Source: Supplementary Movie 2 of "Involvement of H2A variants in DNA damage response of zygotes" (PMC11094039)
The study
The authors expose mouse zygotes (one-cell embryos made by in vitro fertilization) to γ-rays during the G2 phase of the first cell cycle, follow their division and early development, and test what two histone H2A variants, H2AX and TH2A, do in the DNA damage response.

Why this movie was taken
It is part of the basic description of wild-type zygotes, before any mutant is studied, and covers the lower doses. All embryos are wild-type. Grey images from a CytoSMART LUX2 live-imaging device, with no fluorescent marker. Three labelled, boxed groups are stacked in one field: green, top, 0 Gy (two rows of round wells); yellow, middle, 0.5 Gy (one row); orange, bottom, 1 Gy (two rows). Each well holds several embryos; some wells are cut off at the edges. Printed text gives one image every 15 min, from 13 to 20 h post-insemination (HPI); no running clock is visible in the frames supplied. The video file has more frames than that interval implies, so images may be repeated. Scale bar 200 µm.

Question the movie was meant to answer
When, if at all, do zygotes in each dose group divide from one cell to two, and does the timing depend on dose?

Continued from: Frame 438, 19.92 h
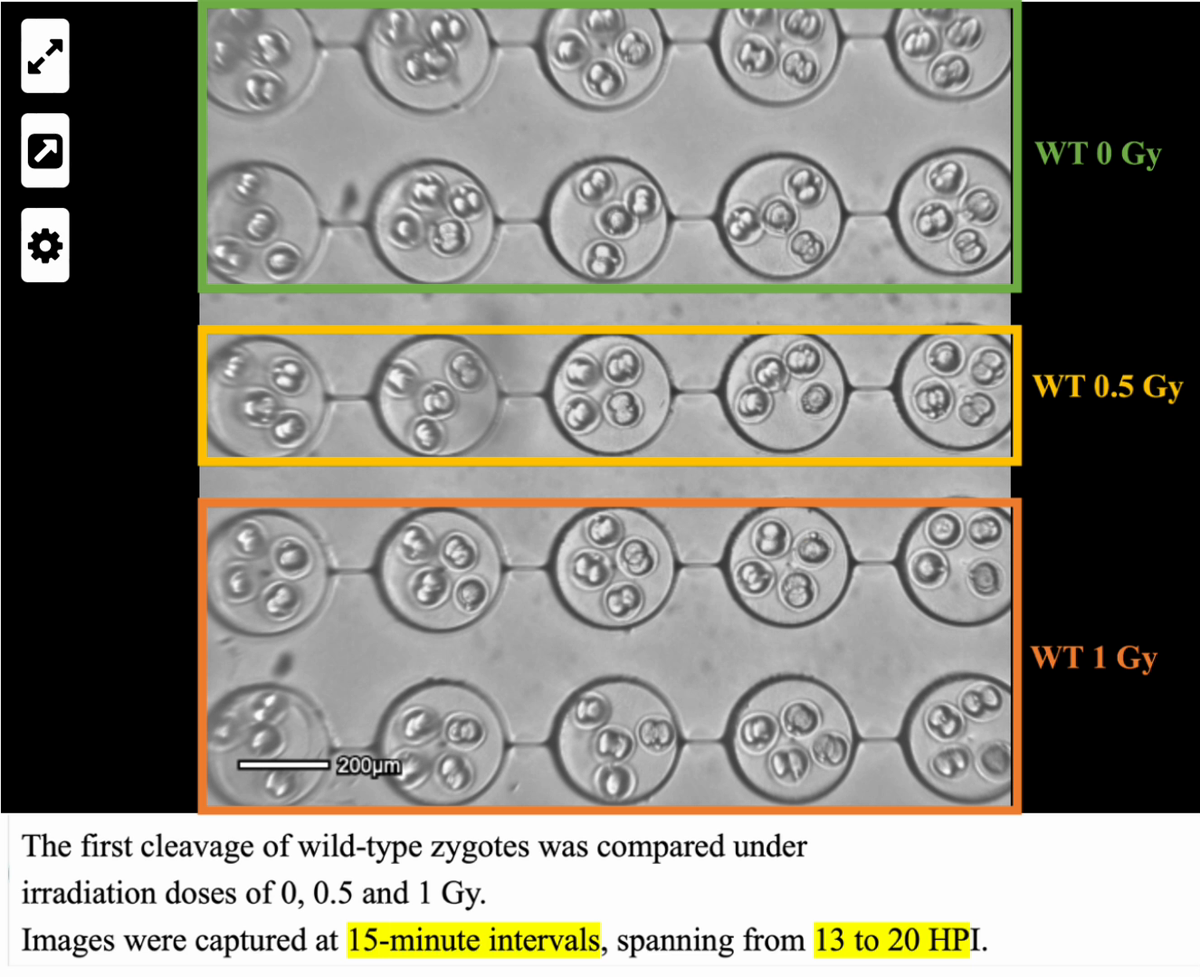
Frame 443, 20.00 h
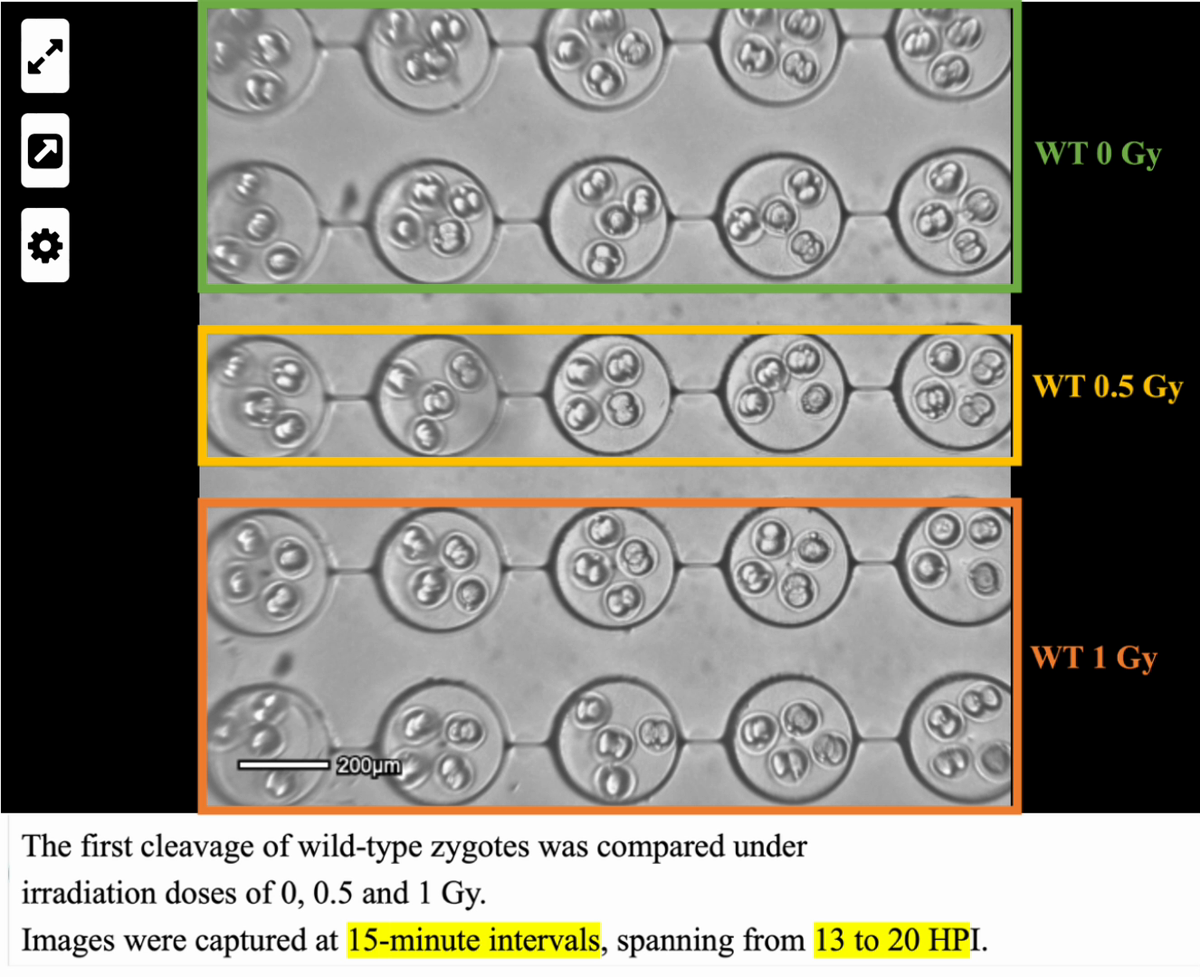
No embryo changes state here, and none could be seen to: these last five minutes fall within one 15-minute imaging interval and show the same acquired image, so the stillness says nothing about the stability of arrest or of the divisions. Divided embryos at all three doses end as two blastomeres within the zona, including the very late 1 Gy divider in the fourth upper well.

Some outlines still look round, among them controls in the third and fourth lower wells and one 0.5 Gy cell in the last well. Each of these showed an abrupt division-like change earlier, so they are probably two blastomeres stacked along the line of view rather than failures of fertilization or division. The embryo that clearly never changed is a single 1 Gy cell in the last upper well, and one such cell cannot be put down to radiation.

The firmer result is timing: irradiation postponed first cleavage without preventing it in most zygotes, probably by holding Cdk1 inactive for a limited time. A difference between 0.5 and 1 Gy remains unproven.

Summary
Mouse zygotes complete a long first cycle on egg-stored products, then cleave when Cdk1 drives mitosis and an actomyosin ring divides the cell. At 13 h, all clearly visible embryos were one cell. Controls began cleaving near 13.9 h; about half of 39 were two-celled or cleaving by 14.4 h, all but one by 15.4 h, and the last divided near 15.7 h. Irradiated zygotes stayed single longer: the first clear cleavage came at about 14.9 h at 0.5 Gy and 15.2 h at 1 Gy. At both doses half had divided by about 15.9 h. Division was essentially complete in all 20 embryos by 16.9 h at 0.5 Gy, and reached about 38 of 40 by 18.9 h at 1 Gy. The likely mechanism is ATM/ATR and Chk1/Chk2 signalling that keeps Cdk1 inactive until repair proceeds; ATM and Chk1 are active in mouse zygotes arrested at G2/M after oxidative sperm damage (PMC3769350). The movie itself shows only the delay. No second cleavage was visible by 20 h, consistent with the long second cycle.

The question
The movie answers most of it. Nearly every zygote in every group divides, and irradiation moves the typical cleavage about an hour and a half later: at 14.73 h about 28 of 39 controls have divided and no irradiated embryo has. The delay does not differ clearly between 0.5 and 1 Gy. First divisions differ by about one imaging interval and the midpoints coincide. Only 1 Gy shows cleavage after 17 h, in about seven of 40 embryos against none of 20, which could be chance. Companion movies of the study support this reading: 0.5 Gy again delays wild-type zygotes, by a little over an hour, with one late divider near 18.4 h, whereas at 10 Gy no clear cleavage comes before about 17.5 h and many zygotes are still undivided at 31 h. Dose therefore matters over a wider range. Both lower doses may already exceed the checkpoint's threshold, which is a few breaks in human fibroblasts (PMC2924841). Some wells are cropped, and blastomeres stacked along the line of view can look like one cell.

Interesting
1. Cleavage times are more scattered after irradiation: the middle half of embryos spans about 0.6 h in controls, 0.9 h at 0.5 Gy and 1.5 h at 1 Gy. Zygotes given one dose may differ in break number, repair speed or cell-cycle age. Confidence is moderate, because no visible control had divided before recording began but the 0.5 Gy group is small. Timing pronuclear envelope breakdown and counting γH2AX foci in the same embryos would separate these causes.

2. Several embryos that had clearly changed shape later looked round again, including a late 1 Gy divider in the upper second well and controls in the lower row. Because controls do this too, their blastomeres probably turned to lie one above the other; furrow regression leaving a binucleate cell is less likely. Confidence is moderate. Membrane and H2B reporters imaged in three dimensions would decide.

3. Some embryos, irradiated and control alike, became oval or oblong one image before cleaving, probably in anaphase, and then divided within about one interval at every dose. If so, the delay lies before anaphase, not in cytokinesis. Confidence is moderate, given 15-minute sampling. Faster imaging with tubulin and chromosome markers, with and without Chk1 or Wee1 inhibitors, would separate G2 delay from slow mitosis.

